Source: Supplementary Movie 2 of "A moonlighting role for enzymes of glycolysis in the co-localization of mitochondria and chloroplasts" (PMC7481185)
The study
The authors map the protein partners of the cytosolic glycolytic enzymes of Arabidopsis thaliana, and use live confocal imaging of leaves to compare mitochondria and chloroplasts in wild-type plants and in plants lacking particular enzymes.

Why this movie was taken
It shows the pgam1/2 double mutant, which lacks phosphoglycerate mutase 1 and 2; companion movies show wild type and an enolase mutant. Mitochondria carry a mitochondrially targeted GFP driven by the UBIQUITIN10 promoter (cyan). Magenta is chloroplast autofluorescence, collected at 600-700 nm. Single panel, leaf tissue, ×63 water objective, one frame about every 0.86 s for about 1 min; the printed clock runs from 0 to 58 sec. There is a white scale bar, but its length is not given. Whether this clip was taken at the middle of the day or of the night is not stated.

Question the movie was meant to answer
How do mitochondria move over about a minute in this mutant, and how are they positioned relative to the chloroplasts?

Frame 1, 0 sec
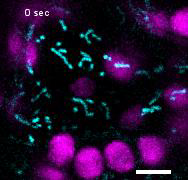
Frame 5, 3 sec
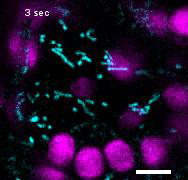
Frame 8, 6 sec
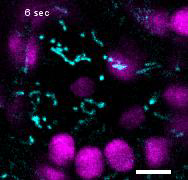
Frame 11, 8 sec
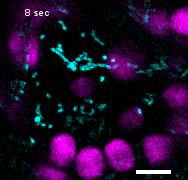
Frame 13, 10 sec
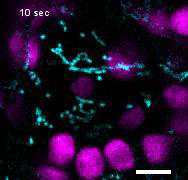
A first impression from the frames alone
The motile mitochondria may lie in an epidermal cell with small, pale chloroplasts, over or beside a mesophyll cell. Seen: the central and lower-right chloroplasts are dimmer and somewhat smaller than the row, yet the central one has a fairly crisp outline and sharp mitochondria run along its margin, so defocus alone explains its dimness poorly. The row stays bright with almost no sharp mitochondria around it. Known: pavement cells have sparse, small, weakly autofluorescent chloroplasts and vigorous streaming, whereas mesophyll cytoplasm is crowded with chloroplasts. Inference: low pairing and high motility here could partly reflect cell type or sparse chloroplasts rather than loss of PGAM1/2. The earlier notes considered a second cell or depth but not this identity, which bears directly on the wild-type comparison.

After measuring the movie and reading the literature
Mutant mitochondria may be in a skin cell
The moving mitochondria in this mutant leaf clip probably sit in a surface (epidermal) cell that holds only a few small, dim chloroplasts, whereas the wild-type clip shows mostly chloroplast-packed tissue, so part of the apparent loss of mitochondrion-chloroplast pairing in these clips may come from comparing different cell types.

In a leaf, surface pavement cells hold a few small, weakly green chloroplasts, while the mesophyll beneath is packed with large bright ones. Which cell do the mitochondria in this pgam1/2 clip belong to? No wall marker or z-stack exists, so identity is inferred, and a thin slice through mesophyll chloroplast caps could not be tested.

The observation holds for 2 of 2 pale chloroplasts. They are about 3 um across against 3.6-4.4 um for four row chloroplasts, with brightness 65-69 against 135-237. Their edges are 5.0-6.3 px wide, against 3.2-5.4 px in the row and 8-9 px in two visibly blurred chloroplasts. They are thus close to focus, though one row chloroplast is clearly sharper. Artificial blur strong enough to dim a row chloroplast toward them made it far too wide. Sharp mitochondria are about seven times commoner around the pale pair than the row.

Other movies support this only in part. The enolase clip has five small crisp chloroplasts, but only mildly dimmer, and there mitochondria surround both small and large ones. In wild type most dim bodies look defocused, but one of five is crisp. Published panels 5b, 5d and 7b again show small chloroplasts among mitochondria. I put a pavement cell at about 70%.

The consequence concerns pairing. Inside mitochondrial territory, random positions lie within 1 um of chloroplast 56% of the time in wild type and 36% in pgam1/2; observed values are 72% and 30%. Chance geometry gives about half of the raw gap in these single clips. The remainder, wild type above chance and mutant not, may be a true genotype effect. High motility is not supported: mutant spots persist longer, and the paper plots lower midday displacement.

The paper states no cell type for these images, only the 'below phase' of leaves. Its reviewers questioned Fig. 5b and morphology, not tissue layer. The chloroplast surfaces used a manual 100-255 threshold; on displayed values the pale pair would fall below it, but raw values are unknown. Supplementary Figs 3 and 4 could not be viewed.

Cell-type-dependent mitochondrial motility is published, and epidermal contamination is a named hazard. New here is only its application to these clips. Complemented lines and several explants favour a genotype effect; matched-cell z-stacks would settle how much of it remains.

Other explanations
1. Thin optical slice through caps of mesophyll chloroplasts, or pale chloroplasts sharing the row's cell: about 15%, main rival, untested. For: a cap is smaller, dimmer and slightly soft-edged, and the pale pair is softer than row3; in the enolase clip mitochondria surround both kinds. Against: few mitochondria near the row; isolated small chloroplasts in separate fields (Figs 5d, 7b). 2. Mutation makes mesophyll chloroplasts small and pale: about 6%. Against: large bright ones share the frame; Fig. 7b shows small isolated ones in ENOblock-treated mt-GFP plants without these mutations. 3. Plain defocus: about 4%. Against: blur controls. 4. Vascular, young or other cell: about 5%. 5. Display or bleaching: brightness is stable, but display scaling prevents comparing brightness between movies. Separate question: even if the cell is epidermal, a PGAM effect on pairing is not excluded; complemented lines and 4-6 explants speak for one.

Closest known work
Nearest: PMC13012880 (passages opened): in Arabidopsis, mitochondria are slower in mesophyll than epidermis, and mesophyll has about 10 times more, larger chloroplasts (citing Barton 2018, not opened). Same: cell type sets mitochondrial behaviour. Differs: no glycolytic mutants. PMC7935954 (passages opened): used protoplasts to avoid mitochondrial images from epidermis, so names this hazard; no pgam1/2 reanalysis in the passages seen. PMC8137707, PMC5821325, PMC8999904, passages opened: small epidermal chloroplasts. PMC13042555 (passages opened): mitochondria elongate in epidermis, not mesophyll, under high light; different stimulus. PMC4593956 (passages opened): no significant association of plastid structure and mitochondria in atminE1 epidermis. PMC9553893 (opening only): repeats the tethering claim. One search for a critique of the source found none. Left as new: only applying the known confound to these published clips and panels, with a chance-geometry estimate.

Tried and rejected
Defocus as the cause of dimness: not supported. Bleaching or drift: brightness stable, small drift. Higher motility than WT: not found (Fig. 6i); rough check only, since spot density differs and WT pixels are 2.7 times coarser. Territorial separation in the enolase clip: tested and not found. Clean absence of small crisp dim chloroplasts in WT: tested, 1 of 5 is crisp. First chance estimate included empty tissue; replaced by territory. Edge fits for WT w1, w7 and enolase b1 were implausible and not used. Chloroplasts were picked by eye. Cap-slicing cannot be tested from one plane.

